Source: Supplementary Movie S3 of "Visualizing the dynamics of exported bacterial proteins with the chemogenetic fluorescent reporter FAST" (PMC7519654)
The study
The authors fuse FAST, a small protein tag that makes an added dye (fluorogen) fluoresce when it binds, to bacterial surface proteins, and test whether it can be used to follow them in live bacteria.

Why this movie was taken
It follows the tagged protein while bacteria multiply into microcolonies. The cells are E. coli MG1655 carrying a plasmid for intimin-FAST (the outer-membrane anchoring part of intimin fused to FAST, under an IPTG-inducible promoter; the movie legend does not mention IPTG). They were taken from a stationary-phase culture and grown on LB agarose at 37 °C with 20 µM HBR-3,5DM, a fluorogen that crosses membranes, so it can report FAST inside the cell as well as at the surface. Green is FAST-bound fluorogen. Single panel, TIRF microscopy, which excites only about the first 200 nm above the coverslip. One frame every 5 min, printed clock 0 to 360 min; no scale bar. The matching brightfield is a separate movie.

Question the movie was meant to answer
Where in the cells is the intimin-FAST signal, and do its level and distribution change as microcolonies grow?

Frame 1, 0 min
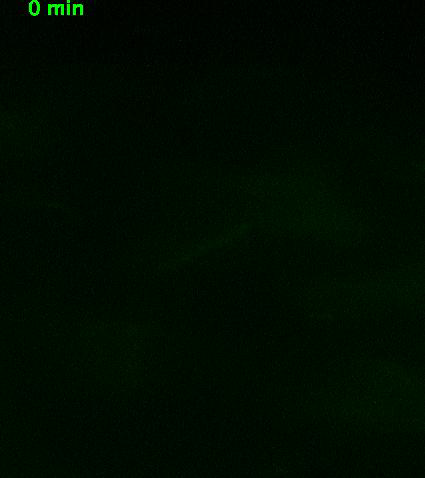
Each E. coli cell makes intimin-FAST in the cytoplasm. In the usual route for intimin, known from other work, the Sec machinery threads the unfolded chain across the inner membrane, periplasmic chaperones escort it, and the BAM complex inserts its β-barrel into the outer membrane, through which the passenger, here FAST, reaches the outside [PMC3467248]. FAST lights up only when it folds and binds fluorogen, and it needs no oxygen-dependent maturation, which matters in dense, oxygen-poor layers [PMC6037777]. Because HBR-3,5DM crosses membranes, the signal can include protein still inside the cell, so brightness alone does not prove export. The experiment asks how this pool changes as growth adds new envelope and dilutes it.

The cells have already multiplied for generations before clock 0: the matching brightfield shows roughly 400 rods packed in flat microcolonies covering about half the field. Yet little FAST-bound fluorogen is detectable near the coverslip. Strong brightening brings out hazes that fall on these colonies and a streak that follows a row of several cells along the lower border of the central colony. The protein is therefore scarce in these growing cells, probably because growth has kept it diluted, or it lies mostly outside the evanescent field. No envelope outline is resolved.

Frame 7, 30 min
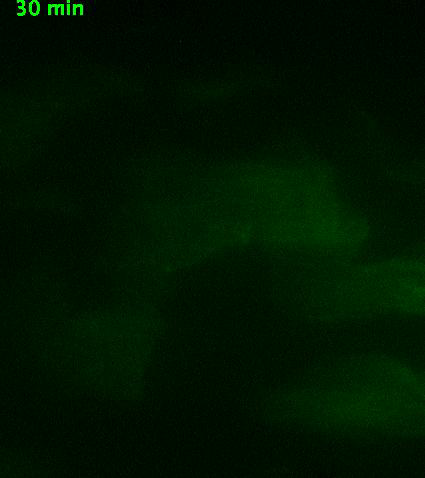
The bacteria now make intimin-FAST faster than growth dilutes it. FAST-bound fluorogen hardly changes for the first 10 minutes, then climbs steadily from about 15 minutes, more than doubling by 30 min after allowing for background. Because FAST needs no slow maturation, its signal should follow synthesis closely.

The rise comes while the colonies are growing slowly, not leaving lag: in the matching brightfield their footprint gains only about 19% in 30 minutes, far below typical LB growth. Cells divide faster than they elongate, so they become shorter, as E. coli does when it leaves exponential growth [PMC12706056]. Less dilution, stronger expression at this stage, or both could explain the accumulation; slow fluorogen entry is possible but less likely after such long growth in the same medium.

The hazes brighten in place and sharpen, and brightfield confirms that they are colonies separated by empty agarose. The rise is uneven, greater in the central and right-hand colonies than in the lower-left one, through differences in expression, contact with the glass or illumination. The original streak merges with the border of the brightening central colony. The diffuse signal cannot separate surface protein from internal protein.

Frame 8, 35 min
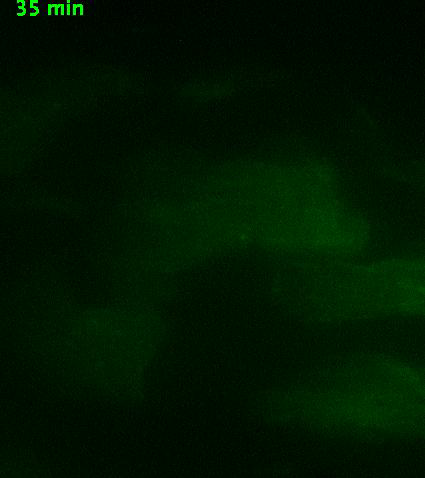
The bacteria keep accumulating intimin-FAST at the same steady pace: FAST-bound fluorogen gains about 9% in these 5 minutes, in the central and right-hand colonies alike, much as in the preceding steps. The matching brightfield keeps a constant focus, which makes a focus change an unlikely cause.

The colonies meanwhile enlarge their footprint by only about 3%, against the 12 to 19% that doubling every 20 to 30 minutes would give, so dilution is weak. The rods are about a fifth shorter than at the start and more numerous, so the cells are dividing while slowing their elongation.

Along the lower border of the central colony, the streak has faded to one small spot although the row of cells that produced it is still there. Those cells probably no longer lie so close to the glass, or the haze behind them now hides them. The spot is therefore not evidence that intimin-FAST clusters in the envelope.

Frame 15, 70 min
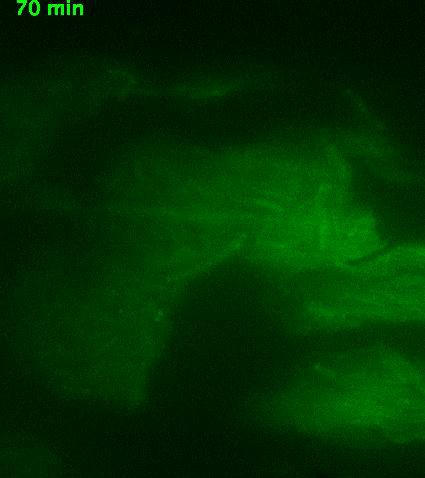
The bacteria are now accumulating intimin-FAST clearly faster than growth dilutes it. FAST-bound fluorogen rises by about a third to 50 minutes, then by about 60% more to 70 minutes, in every major colony, while the matching brightfield shows the footprint growing only 13% in the whole interval. Dilution this weak cannot hide synthesis, so protein builds up.

The cells are reshaping as growth slows: they go on dividing with little elongation and are now about 30% shorter than at the start. This is what E. coli does on its way to stationary phase [PMC12706056], and crowding or nutrient limitation in the layer could drive it. Brightfield shows one flat layer in focus, with no sign of cells stacked above it.

The dark line where the central and right-hand colonies meet is not empty space: a continuous row of rods lies along it. Those cells either hold little intimin-FAST or sit farther from the glass. From about 60 minutes, parallel rod-like streaks emerge elsewhere, so the hazes are packed cells. A streak returns beside the earlier spot, favouring contact over clustering. Surface protein is not separable from internal protein.

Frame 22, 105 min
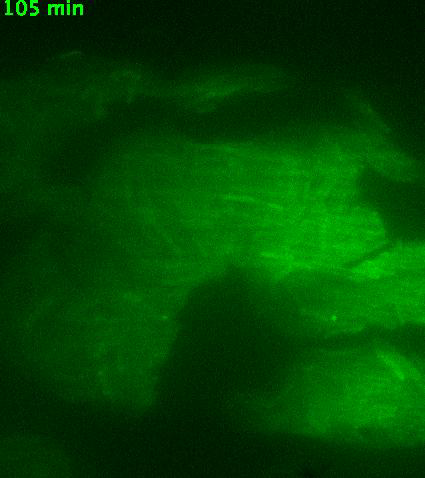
The bacteria keep making intimin-FAST faster than growth dilutes it. FAST-bound fluorogen climbs steadily, by about 44% in 35 minutes with a pause near 90 to 95 min, and by a similar fraction in all the main colonies. The lower-left colony stays dimmer but keeps pace, so expression, contact with the glass or uneven illumination sets its level lower.

The colonies add only about 8% to their footprint in the matching brightfield, and the cells have stopped getting shorter. They remain a single layer, so growth is slowing rather than turning upward. Cells pressed down by their neighbours could add some brightness without new synthesis, since TIRF favours whatever lies closest to the glass.

More parallel streaks appear inside the colonies, matching rods packed side by side. The row of rods between the central and right-hand colonies stays dark while its neighbours brighten, so neighbouring cells differ in level or in distance from the glass. A small bright spot in the right-hand colony holds its place from about 90 minutes. Few spots are present, and they do not yet favour any part of the cell. Surface and internal protein remain inseparable.

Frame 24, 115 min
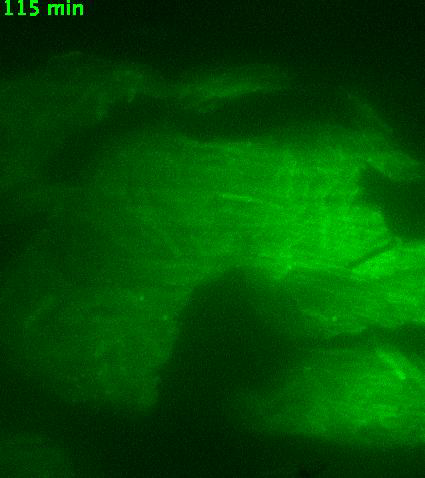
The bacteria are still making intimin-FAST, or at least not diluting it: FAST-bound fluorogen rises by 10 to 12% in all the main colonies, the lower-left one included. So even a gain could also come from a small rise in illumination, but it continues the climb of the past hour.

The footprint of the layer does not measurably change in these 10 minutes in the matching brightfield, although typical LB growth would add about 26 to 41% to cell mass. The cells remain in one focused layer, so they are growing very slowly rather than escaping upward.

Cells within the layer still shift a little. One long streak keeps its left part while its right part fades, as if a cell there slid or tilted away from the glass. A bright spot at the central colony's edge appears only at 110 minutes, and the longer-lived right-hand spot stays put but weakens. Brief contact with the glass could explain both, and protein clusters are not established. The dark row between the colonies persists along its line of rods. No envelope outline is resolved.

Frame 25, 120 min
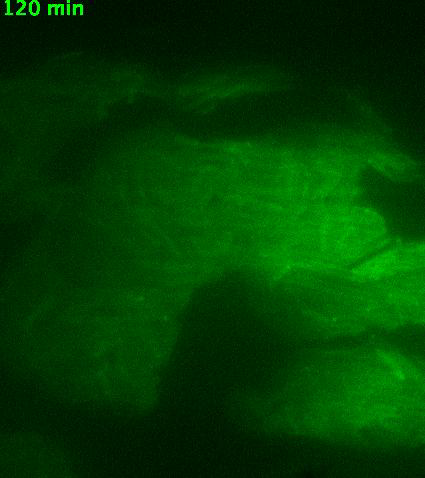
The bacteria probably did not lose intimin-FAST in these 5 minutes, although FAST-bound fluorogen dims by about 20% at once. The loss is nearly the same fraction in every colony and in the stray light over empty agarose, while the matching brightfield keeps its focus and the cells stay in place. With the layer growing this slowly, dilution could remove only a few percent even if synthesis stopped. Such a shared step fits a change in excitation or exposure better than simultaneous shutdown or degradation, though a fall in fluorogen supply cannot be excluded.

One local change probably is cell movement: the long streak in the central colony disappears and a small dark patch opens at its left end, as if that cell slid or lifted out of the evanescent field. The right-hand spot stays in place but fades further, so it does not establish a protein cluster. No envelope outline is resolved.

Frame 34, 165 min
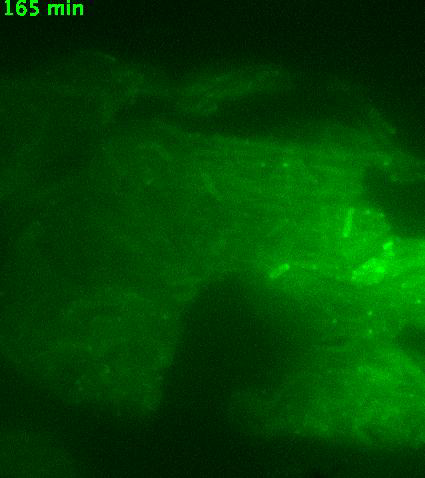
The bacterial layer now nearly stops growing, and intimin-FAST becomes uneven instead of simply rising. The matching brightfield shows the footprint gaining only about 2% in 45 minutes, with cells hardly moving by the end. FAST-bound fluorogen rises to about 145 min, then settles: the central colony ends slightly dimmer than it began, while the lower-left gains modestly and the right-hand side more. Local synthesis and contact with the glass probably both contribute.

A few cells stand out. Short rods sharpen at the central colony's lower edge from about 130 min and in its right-hand lobe from 135 min, and a group of neighbouring rods beside the dark diagonal row brightens from about 140 min. In brightfield these are ordinary rods in the packed layer, so high expression or close contact is likelier than gross damage. The diagonal row loses its darkness by 165 min although its rods never left, so those cells gained signal or settled onto the glass. The horizontal gap, which really was empty, has mostly closed.

Lasting spots also appear. By 150 to 165 min about 60% lie at the dark junctions where cell ends meet, against about 20% expected by chance. This is the first sign of protein gathering at or between poles. Export remains unproven.

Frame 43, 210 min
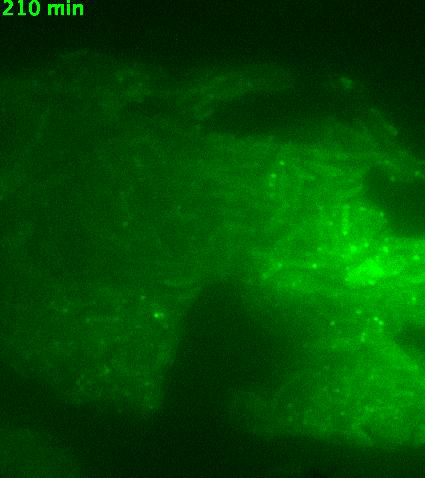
The bacteria keep a fairly steady level of intimin-FAST, with some gain on the right, but more of it gathers in spots near cell ends. FAST-bound fluorogen shows more small spots around the bright patch and in the lower colonies, and about 60% lie where rods meet end to end in the matching brightfield, roughly three times chance. A whole-field brightening at 185 min comes with a one-frame displacement of the fluorescence image, so it is not synthesis.

The layer has essentially stopped growing: its footprint gains about 2% in 45 minutes, and cells barely move by the end, although typical LB growth would multiply mass three- to fivefold. The sheet remains one focused layer. The cells are probably entering stationary phase, so protein made now is hardly diluted.

A rod in the central colony that emerges by 180 min looks beaded, and the older upright rod becomes more punctate, so some cells show protein gathering along or at the ends of one body. Both fade by 210 min without leaving a hole in the layer, so they probably lost contact or signal. Polar outer-membrane clusters, aggregates pushed to the poles, or material shed between cell ends could all produce the spots. Export remains unproven.

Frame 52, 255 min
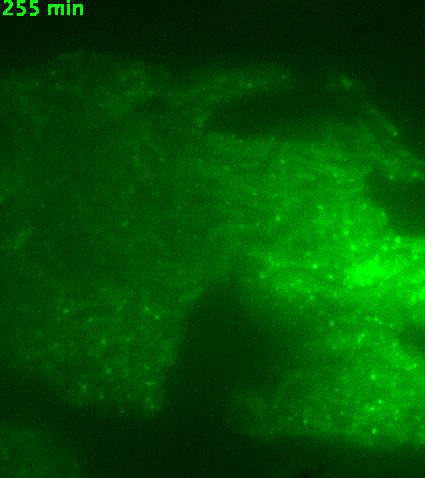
The bacteria at the glass keep their intimin-FAST level roughly steady, with a modest gain on the right, while more of it becomes concentrated at cell ends. By 255 min, well-contrasted spots are about 60% more numerous than at 210 min, and nearly three quarters lie at the junctions between poles in the matching brightfield, against about a fifth by chance. The dip and recovery around 235 to 245 min coincide with a blurred brightfield and a displaced fluorescence image, so they are not changes in the cells. The spots remain after focus and position return.

The layer is now almost motionless, with no measurable spreading, so the spots are not being carried to the poles by continuing growth. In growing E. coli, old outer-membrane proteins move toward poles as new ones are inserted elsewhere [PMC9242858], but that process needs growth. Protein deposited at recent division sites, aggregates excluded to the poles, or material collecting between cells fits a resting layer better.

Several spots persist, including one left of the bright patch, while the brightest lower-left spot fades. The upright rod is gone by 230 min, but no gap opens where it lay, so that cell probably lost contact or signal. Export remains unproven.

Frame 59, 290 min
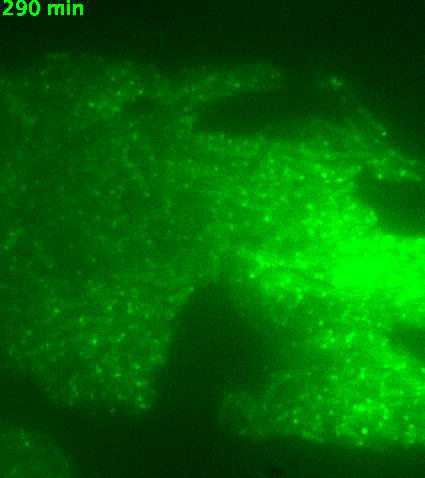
The resting bacteria probably accumulate intimin-FAST again, and the spots at cell ends multiply across the whole layer. FAST-bound fluorogen holds steady to 270 min, rises about 7% by 280 and climbs steeply to 290 min in every major colony, most on the right. The later part is uncertain: between 280 and 285 min the fluorescence image jumps sideways, and the matching brightfield loses focus by 290 min. The earlier gain precedes both, and in it the spots and the diffuse signal rise by the same fraction. Because the layer no longer spreads, even modest synthesis would build up with no dilution to oppose it.

Spots now dot the central and left areas that were mostly diffuse, and many older ones keep their relative positions. In the sharp frames before the jump, about three quarters lie where poles meet. Polar membrane clusters, polar aggregates or material held between cell ends would fit. The bright patch saturates, so its enlargement need not mean cells spreading, and the colony border beside it stays put. No outline separates surface from internal protein.

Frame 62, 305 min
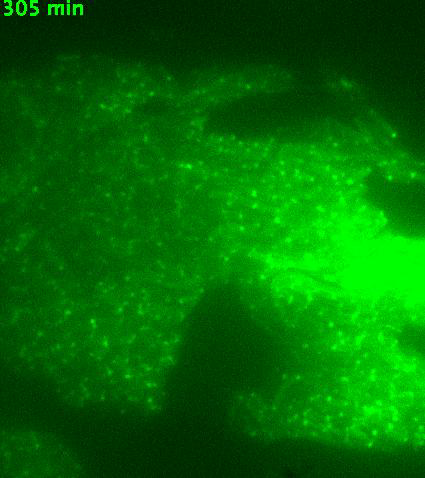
The bacteria hold the higher intimin-FAST level reached after 280 min. FAST-bound fluorogen peaks at 295 to 300 min and eases slightly by 305. At 300 min the fluorescence image jumps back to its earlier position and the matching brightfield is sharp again, yet the signal remains about a quarter above its 280 min level. Displacement and defocus therefore do not explain the gain; new synthesis or stronger excitation still could.

The layer itself rests: no cell outline moves appreciably and the footprint is unchanged, although elongation at typical LB rates would push neighbours 20 to 30% further apart in 15 minutes. The saturated patch spreads because neighbouring cells and the haze around them brighten, not because cells spread.

About 80% of the spots lie where cell ends meet, four times chance. Intimin-FAST is therefore gathering at poles or in the small spaces between them. In a resting layer such stability fits slowly diffusing outer-membrane clusters, polar aggregates inside cells, or membrane trapped between neighbours. A short streak in the central colony stands out from 300 min, perhaps through new contact or local accumulation. Export remains unproven.

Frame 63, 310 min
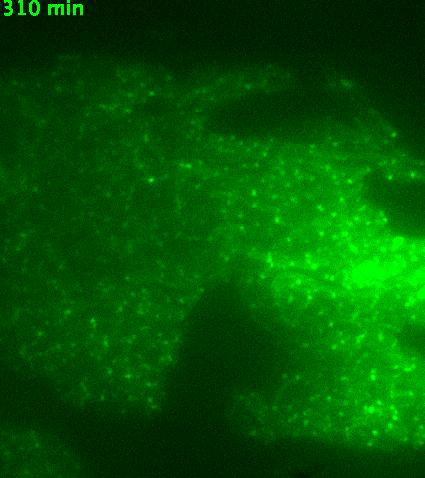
The bacteria probably did not lose much intimin-FAST in these 5 minutes, even though FAST-bound fluorogen dims in every colony. Diffuse signal falls by about 22% almost uniformly, and stray light over empty agarose falls as much, while the matching brightfield keeps its focus and the cells stay still. In a layer that no longer grows, dilution cannot explain this. A change in excitation, or a shallower evanescent field, fits best; rapid loss of diffuse protein or of fluorogen remains possible.

The spots lose only about 12%, half as much as their surroundings, so they stand out better and keep their positions. This favours protein concentrated close to the glass, with some of the haze coming from farther away. The saturated patch shrinks to a core surrounded by separate spots, so its earlier enlargement was partly glare.

Because the level returns to that of 280 min, the steep rise after that time is weaker evidence for synthesis. The location is firmer: about 80% of spots still fall on the junctions between cell ends, which suggests polar envelope clusters, polar aggregates or material trapped between poles. Export remains unproven.

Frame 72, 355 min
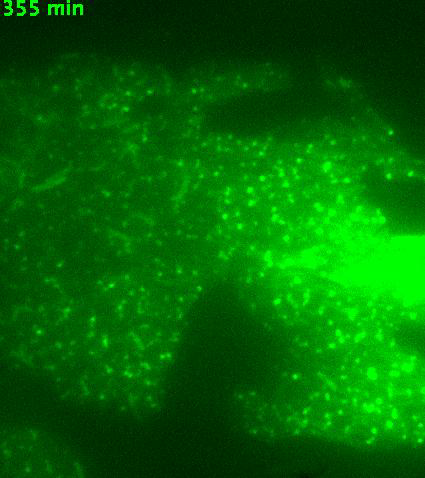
The resting bacteria probably accumulate intimin-FAST once more, with much of it in long-lived deposits at cell ends. FAST-bound fluorogen stays near its reduced level until 330 min, then climbs by about 20% through 340 to 355 min in all colonies. Spots and diffuse signal rise by a similar fraction, as does stray light over the empty agarose. Undiluted synthesis in cells that have stopped growing would fit, but a gradual rise in excitation would look the same.

Most of the spots keep their places, and nearly 80% lie where poles meet in the matching brightfield, against about 20% by chance. Polar membrane clusters, aggregates at the poles or material held between cells would all fit.

The bright patch saturates widely from 340 min, and its straight upper edge follows the border of the right-hand colony against empty agarose. The cells beneath it look like ordinary rods, so strong expression or close contact is likelier than visible damage; uneven illumination may add to it.

In the left colony, a slightly curved rod appears by 330 min and a rod lying alongside it brightens by 355. Both match cells already in the layer, so they probably settled onto the glass or gained signal rather than grew. Export remains unproven.

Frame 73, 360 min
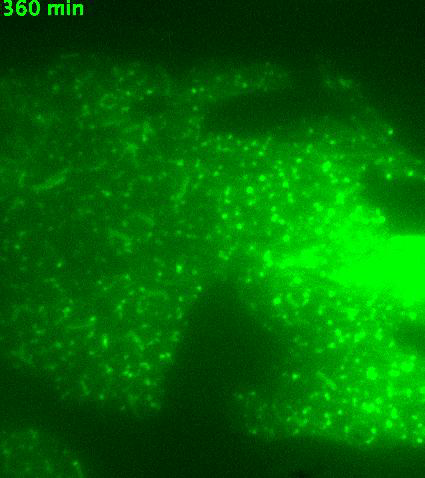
The resting bacteria hold their intimin-FAST level steady over these last 5 minutes: FAST-bound fluorogen changes by only a percent or two, and most spots keep their place and strength. The rise since 330 min has therefore paused.

Two ring-like patterns draw attention. The incomplete ring below the bright patch and the fuller one in the upper-left colony look like outlined round cells, but the matching brightfield shows only short, ordinary rods there. Each ring runs across several of them, through their end junctions and along parts of their sides. They are best read as neighbouring deposits around a small group of cells, not as the envelope of one rounded cell. One spot near the dark gap brightens alone, perhaps by closer contact.

Over the whole movie, intimin-FAST rises from near nothing in slowly growing colonies to a bright diffuse level as growth stops, then gathers in lasting spots, about 80% of them where cell ends meet. That points to accumulation at or between poles in a resting single layer. Whether it lies on the surface, inside the poles or in the spaces between them remains unresolved.

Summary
E. coli makes intimin-FAST in the cytoplasm and, by the usual intimin route, exports it through Sec and inserts it with BAM. Its level reflects synthesis against dilution by growth. At clock 0 the bacteria already form flat microcolonies of hundreds of cells, as the matching brightfield shows, yet FAST-bound fluorogen is barely detectable. It climbs from about 15 min to 115 min, while the footprint of the colonies grows only about 1.5-fold. Cells divide with little elongation and are about 30% shorter by 70 min, as when E. coli approaches stationary phase [PMC12706056]. Spreading nearly stops by about 165 min, and the layer stays a single sheet. Accumulation therefore accompanies slowing growth, probably because dilution fades, perhaps with stronger expression too.

The signal then becomes uneven: a few rods, a right-hand patch and lasting spots stand out by 165 min. Spots multiply to 255 min and dot nearly the whole layer by 290. Brightness rises after 270 min, drops at 310 and rises again from 330 to 355. The shared drops of about 20% at 120 and 310 min occur with brightfield unchanged, so they probably reflect excitation or depth, not the cells. Displaced images at 185, 235 to 240 and 285 to 295 min also disturb the readings.

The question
The movie, read with its brightfield, answers this partly. Level and distribution both change: diffuse signal rises from near nothing (0 min) to bright, streaky colonies (105 min), and becomes strongly punctate by 305 and 360 min. The spots are not random. Up to about 135 min the few present show no preference, but about 60% lie where cell ends meet at 150 to 210 min, three quarters by 255 to 270 min and about 80% from 300 min, against about 20% by chance. Intimin-FAST thus gathers at poles or in the spaces between them.

What remains unresolved is the compartment. The fluorogen crosses membranes, so polar surface clusters, aggregates in the poles and material trapped between cells look alike. Saturation on the right and changes in excitation leave the late level uncertain.

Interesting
Polar spots after growth: in growing E. coli, old outer-membrane proteins are carried toward the poles as new ones are inserted elsewhere, and little is inserted at old poles [PMC9242858]. That transport needs growth, yet most spots here appear after spreading has stopped. Protein inserted at the last division sites, misfolded protein excluded to the poles, or membrane shed into the gaps could explain them. I am fairly sure of the location, unsure of the cause. A fluorogen that cannot cross membranes, a membrane dye and an aggregate marker such as IbpA would separate these.

Uneven cells: the right-hand patch and a few rods (165 min) far outshine their neighbours, while a row of rods between two colonies stays dark from about 60 to 150 min. All look like ordinary packed rods in brightfield. Plasmid-copy differences, distance from the glass or uneven illumination could explain this. The difference is clear, its cause unknown. A constitutive reporter on the plasmid, imaged confocally, would test it.

Signal rising as growth slows: weaker dilution alone may be enough, or the promoter may become more active. I think both are possible. Measuring total FAST per cell in cultures held at fixed growth rates, with an untagged reporter from the same promoter, would tell.

